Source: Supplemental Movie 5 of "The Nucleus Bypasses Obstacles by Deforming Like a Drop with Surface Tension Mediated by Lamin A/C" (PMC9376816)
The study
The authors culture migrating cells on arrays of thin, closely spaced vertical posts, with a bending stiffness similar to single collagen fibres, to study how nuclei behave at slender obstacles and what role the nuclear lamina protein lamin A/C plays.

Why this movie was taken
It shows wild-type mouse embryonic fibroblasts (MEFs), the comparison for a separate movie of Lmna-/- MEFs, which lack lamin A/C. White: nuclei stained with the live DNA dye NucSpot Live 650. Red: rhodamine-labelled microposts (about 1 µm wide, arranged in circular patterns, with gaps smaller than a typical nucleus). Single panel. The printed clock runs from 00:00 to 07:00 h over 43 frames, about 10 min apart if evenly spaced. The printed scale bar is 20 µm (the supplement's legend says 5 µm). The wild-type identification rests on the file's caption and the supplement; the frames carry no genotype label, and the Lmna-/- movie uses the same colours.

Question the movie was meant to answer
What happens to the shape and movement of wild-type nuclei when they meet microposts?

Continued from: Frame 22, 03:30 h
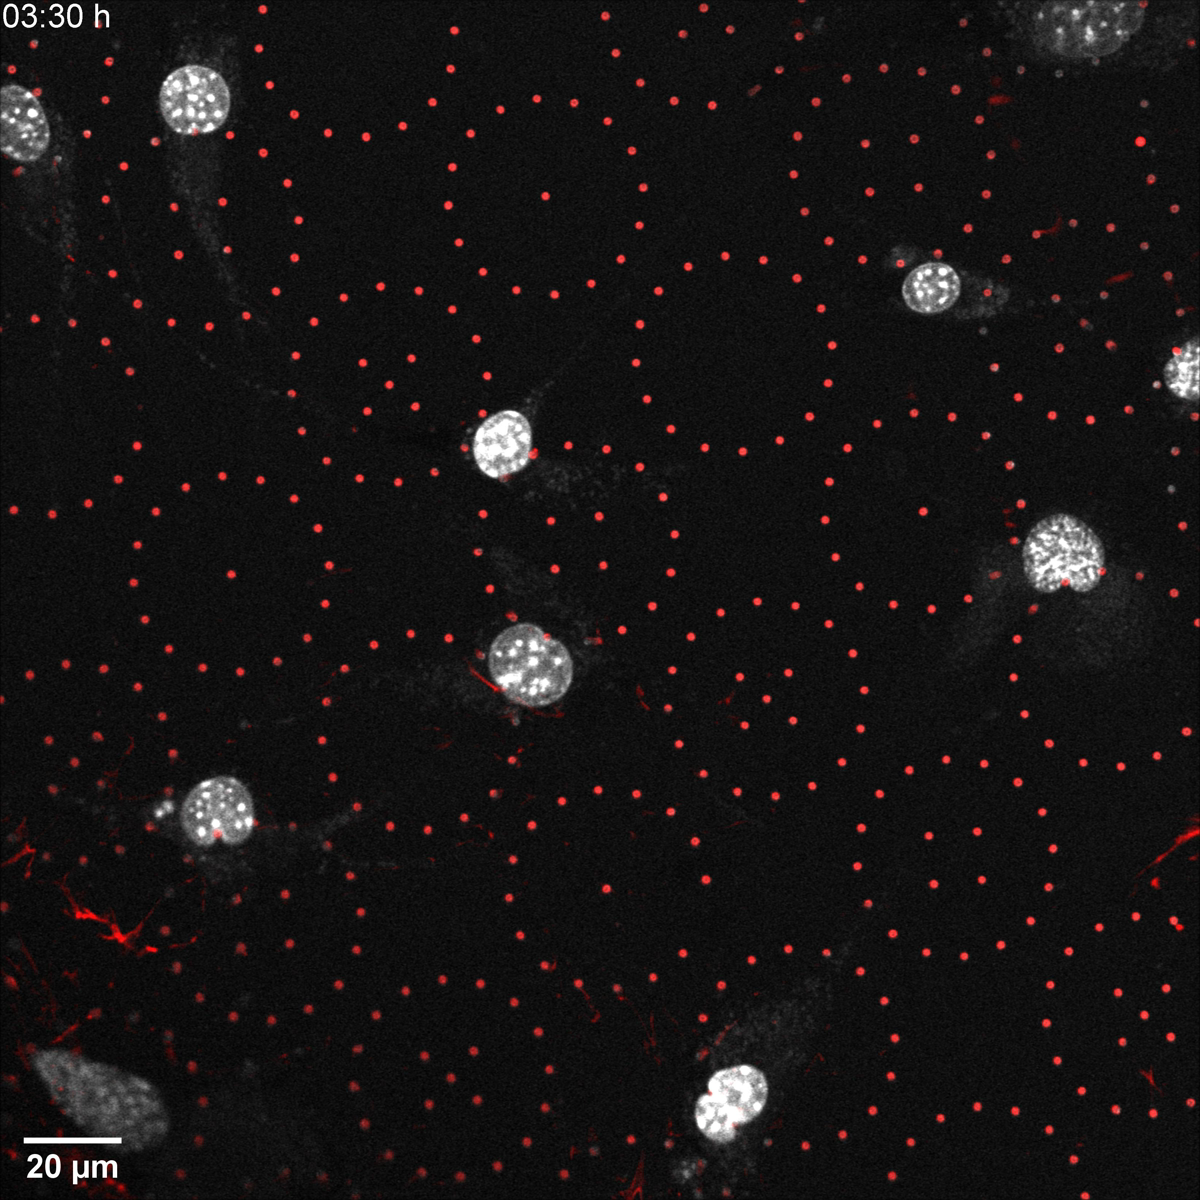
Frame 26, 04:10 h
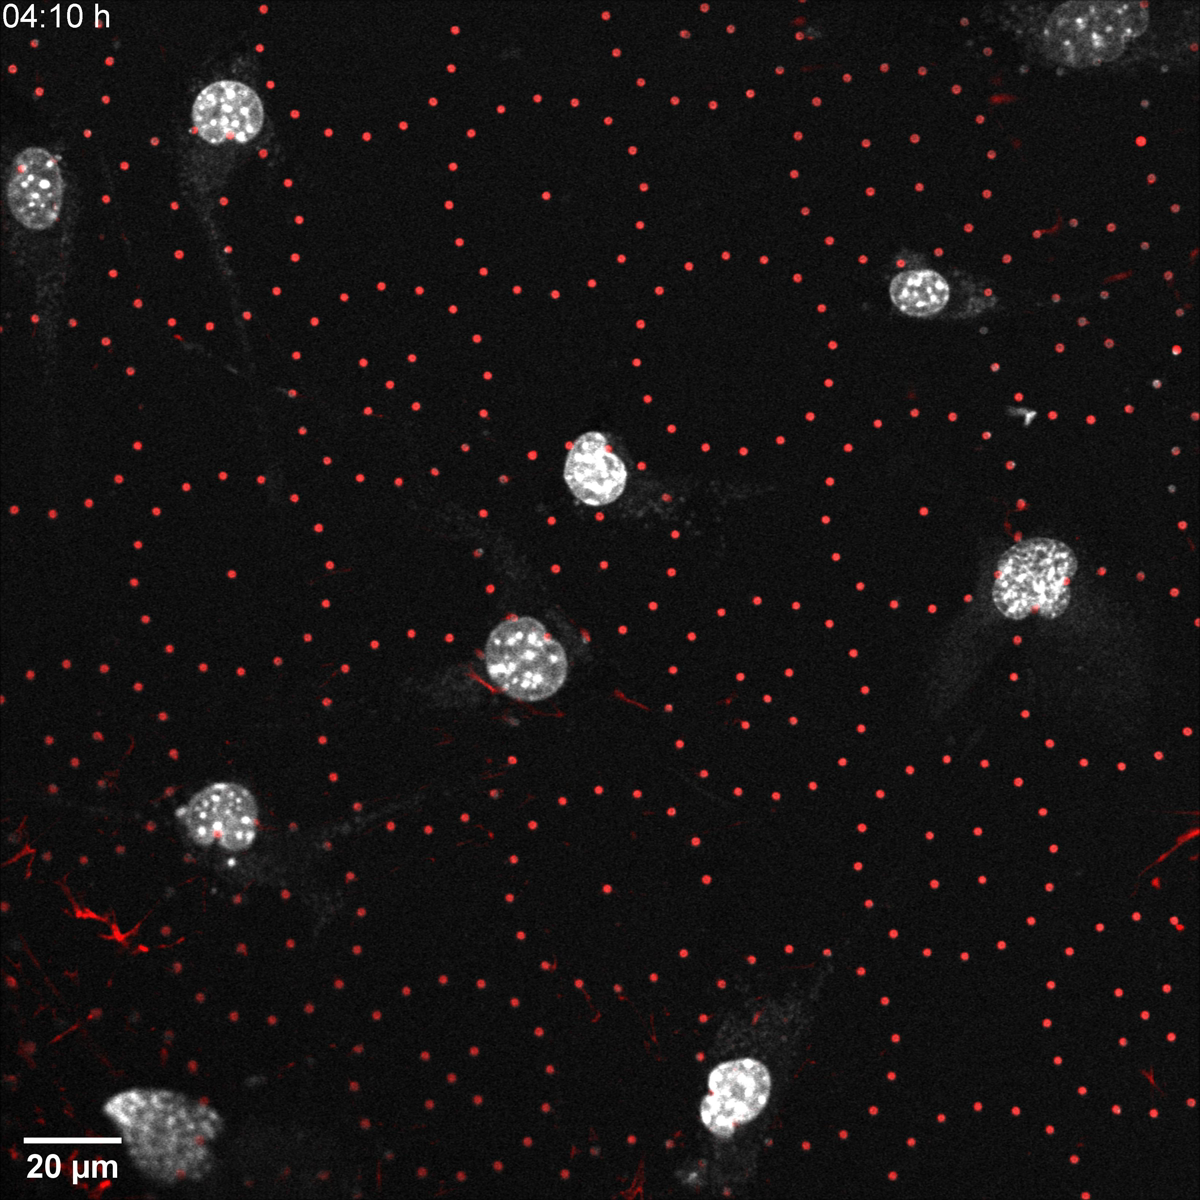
The oval nucleus is squeezing through another row of posts, and its shape changes with each contact. It travels about 20 µm toward its faint cytoplasm. A post notches its underside at 03:40, but it becomes smooth and elongated by 04:00, with a post inside its outline. By 04:10 its front is rounded past a gap of about 7 µm while a small trailing lobe remains pinched. This again suggests elastic recovery, with cytoskeletal pulling from the front or pushing from behind both possible.

The remaining daughter nucleus slips sideways about 8 µm: its original notching post now indents its flank, while another dents its leading edge. Moving dents suggest sliding or rotation rather than fixed folds. The lower nucleus's lobe nearest its cytoplasm still dominates, and its neck seems wider, supporting gradual transfer. Sustained contacts still hold the lower-left notch and central dent.

The pale nucleus at the lower-left edge comes free. Stretched to about 34 µm by 04:00, it retracts its trailing tip by roughly 17 µm in the next ten minutes while its body shifts about 8 µm, and chromatin crowds brightly in the shortened tip. So abrupt a release fits a nucleus, or its cell's tail, held behind under tension and then let go. A wild-type nucleus can therefore be held back for hours, though poor focus hides what held it.

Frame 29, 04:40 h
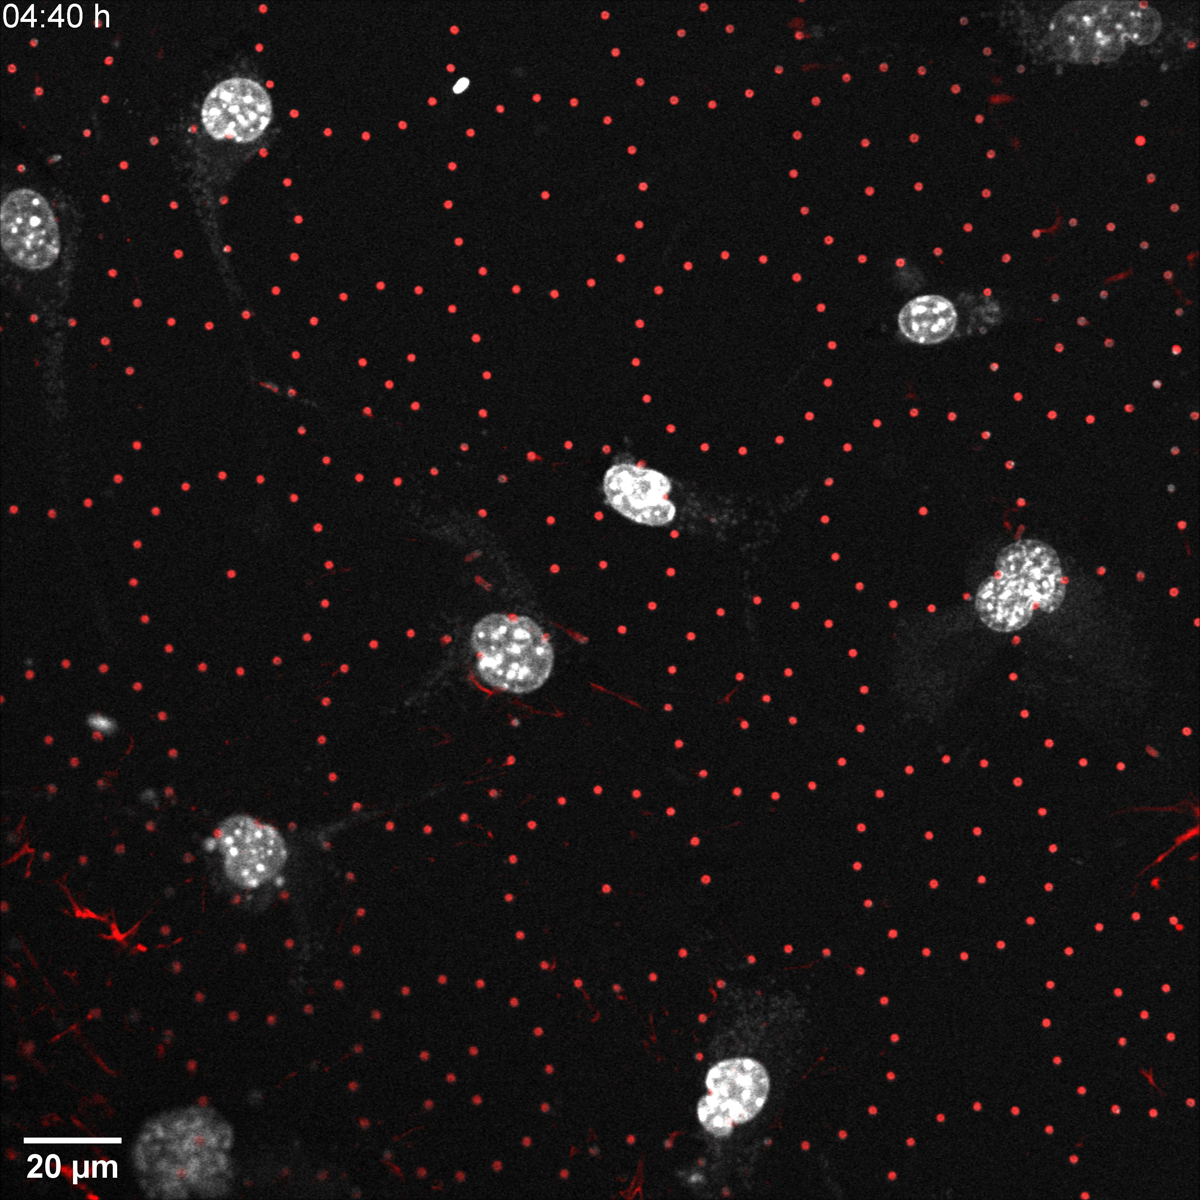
The lower-left nucleus finally clears the post that had notched it for hours. The post lies in its lower cleft at 04:10, inside its outline at 04:30, and behind it by 04:40, after about 9 µm of travel. The cleft does not vanish at once: a hollow about 0.8 µm deep remains on its trailing side, nearly 5 µm from any visible post, against 1.3 µm while the post sat in it. A long-held indentation thus reverses only in part at first, as a viscous or slowly relaxing nucleus would. Whether the nucleus rode over the post or closed around it remains unresolved.

The oval nucleus draws in its pinched trailing lobe and is smooth by 04:20, then acquires a deep notch as its leading side meets another post by 04:40. Rebound and renewed denting thus take only tens of minutes. The pale nucleus at the lower-left edge goes from teardrop to compact and roughly round by 04:20, so even that extreme stretch was largely recoverable.

The remaining daughter pushes a growing lobe between two posts, becoming clearly bilobed while its centre moves only about 3 µm; chromatin is probably being forced through the constriction under sustained load. The central nucleus shifts similarly little, but posts beneath its cell's faint extension become smeared, suggesting that traction is bending them. The lower nucleus stays folded.

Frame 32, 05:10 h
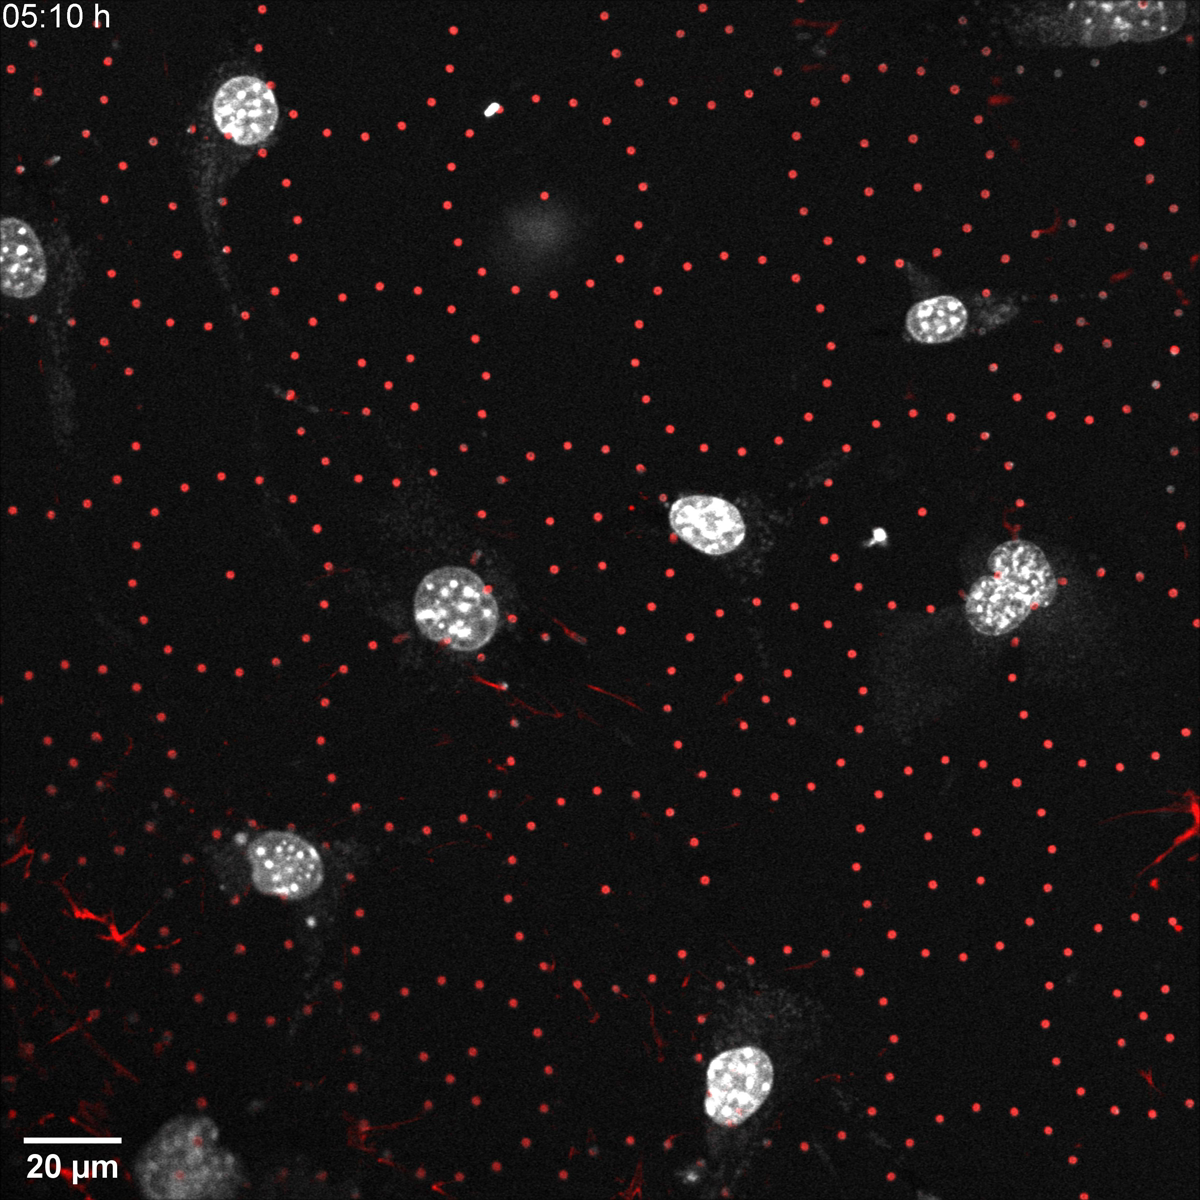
Three wild-type nuclei lose most of their indentation at nearly the same time, two of them as they slip off their posts. The central nucleus, almost stationary for hours, is pinched from both sides by posts at 04:50, slips through by 05:00 and is nearly round at 05:10, with a slight dent at a post on its trailing edge. It travels about 15 µm toward its faint cytoplasm, where posts had looked bent, consistent with traction there preceding nuclear advance. The oval nucleus also moves about 15 µm: its notch becomes a waist, then a small trailing lobe, then a smooth outline.

The lower nucleus is most telling. Folded for about four hours, it draws most of its minor lobe back past one of its two posts and is nearly a single ovoid by 05:10, while moving only 2 µm or so. A dent about half a micrometre deep stays where the other post still touches. Such late rebound argues against a fixed fold and fits stored elastic tension, probably lamina-based, though cytoskeletal pulling could help.

The daughter nucleus stays bilobed between its posts. The lower-left nucleus moves about 8 µm, and its post-free trailing hollow shallows to about 0.5 µm. Its recovery is therefore slower than that of the oval nucleus, perhaps because it was dented far longer.

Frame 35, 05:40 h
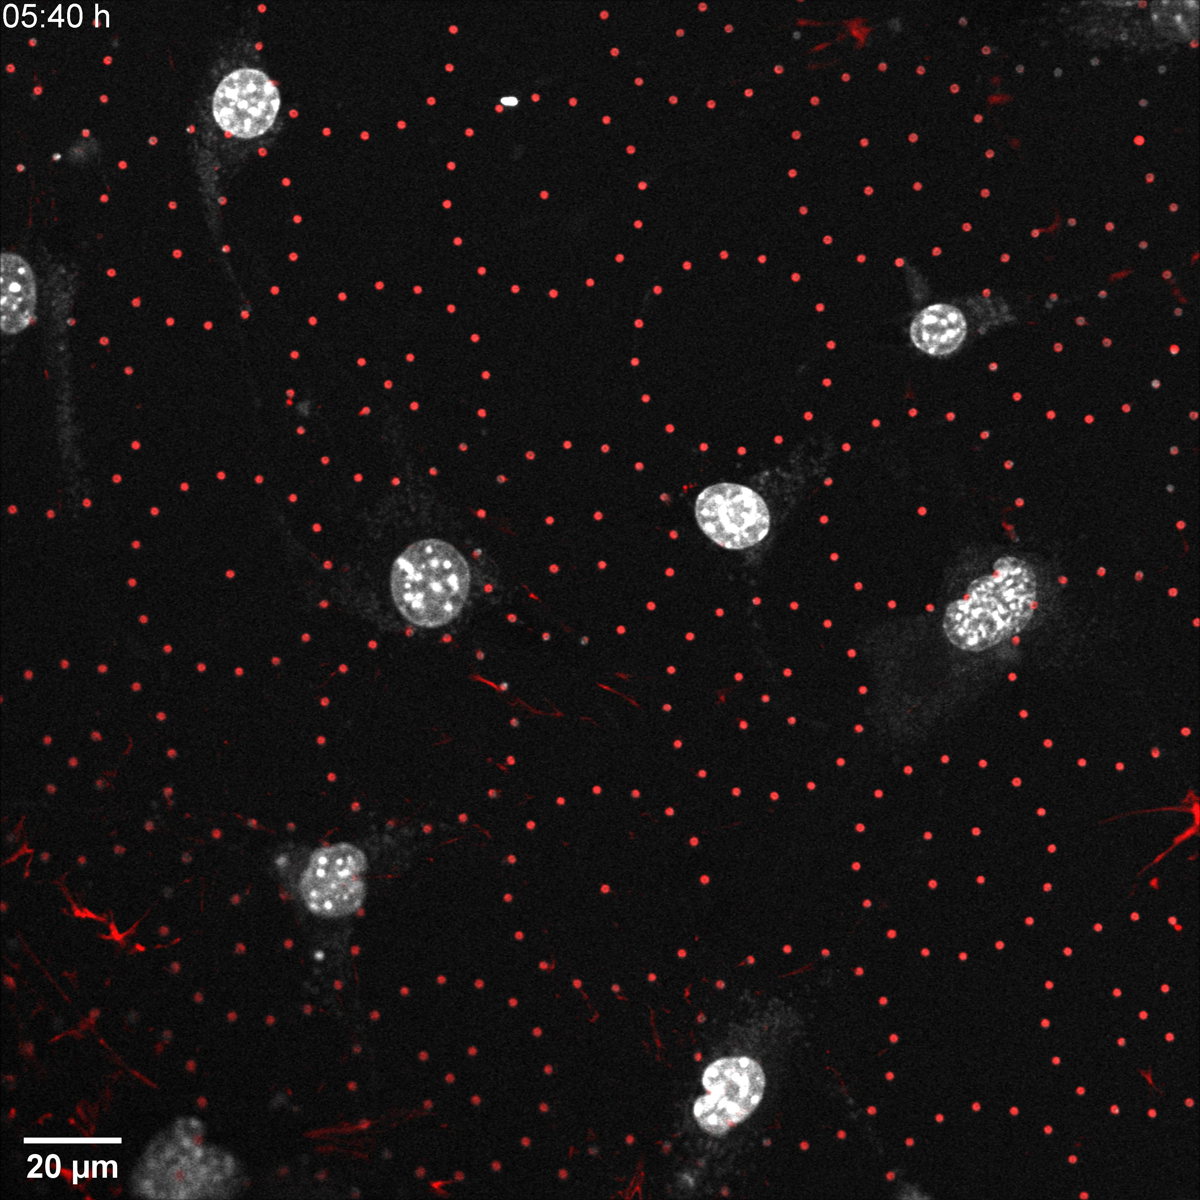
Recovery in these wild-type nuclei is real but not final, because a nucleus still among posts can fold again. The lower nucleus, nearly a single ovoid at 05:10, is notched more deeply on its flank by 05:20 and bilobed again by 05:40 while moving only 2–3 µm. Its lamina may rebound, but local load soon dents it again.

The lower-left nucleus travels about 11 µm and largely loses its trailing hollow by 05:20, some 40 minutes after its old post was left behind. A post smears at its leading edge at 05:30 and sits in a new cleft by 05:40, so the post probably bends as the nucleus dents. The central nucleus moves about 7 µm off its posts and stays smooth, and smeared posts around it become round again, as elastic posts should.

The daughter nucleus advances about 5 µm toward its spread cytoplasm, its deep waist opening into a longer body with shallower notches. The small upper-right nucleus rounds up without visible post contact, perhaps through relaxed cytoskeletal tension or tilting.

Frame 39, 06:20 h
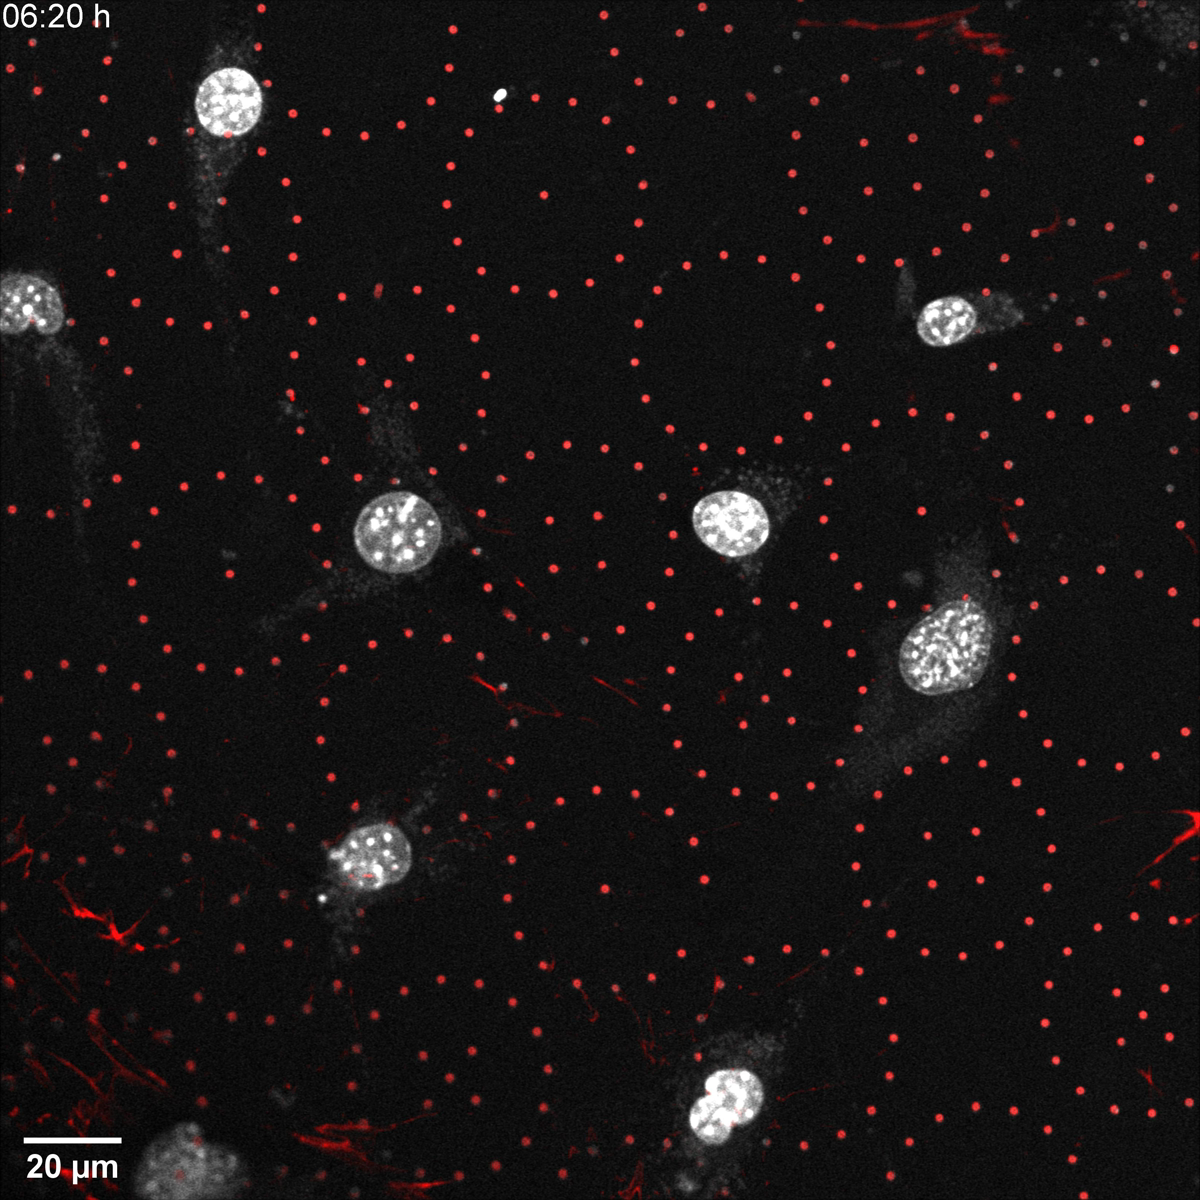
Sustained post contact and free passage give opposite outcomes side by side. The daughter nucleus advances about 13 µm toward its spread cytoplasm, sheds its notches by about 06:10 and fills out into a smooth, broad ovoid. Its hours-long bilobed shape was therefore reversible. The lower nucleus barely moves, and its cleft deepens into a narrow neck between two rounded lobes, consistent with continued load rather than elastic failure.

The lower-left nucleus travels about 10 µm. The post that notched its front lies inside its outline by 06:00 as a smear beside a bright chromatin streak, then toward its rear by 06:20, and the cleft has closed. One of the two small DNA-positive bodies that have trailed this nucleus throughout now abuts it, so the apparent projection at 06:20 is probably not pinched nucleus.

Two nuclei spin without folding. The central nucleus moves about 13 µm while its bright chromatin bar turns roughly 80° clockwise. The upper-left nucleus shifts less than 4 µm yet its chromatin pattern turns about 210° counterclockwise, its outline still round beside two posts. In fibroblasts generally, such rotation can be driven by dynein or actin flow, and here it shows that a wild-type nucleus can turn against nearby posts. A left-edge nucleus, moving back into the field, acquires a new notch.

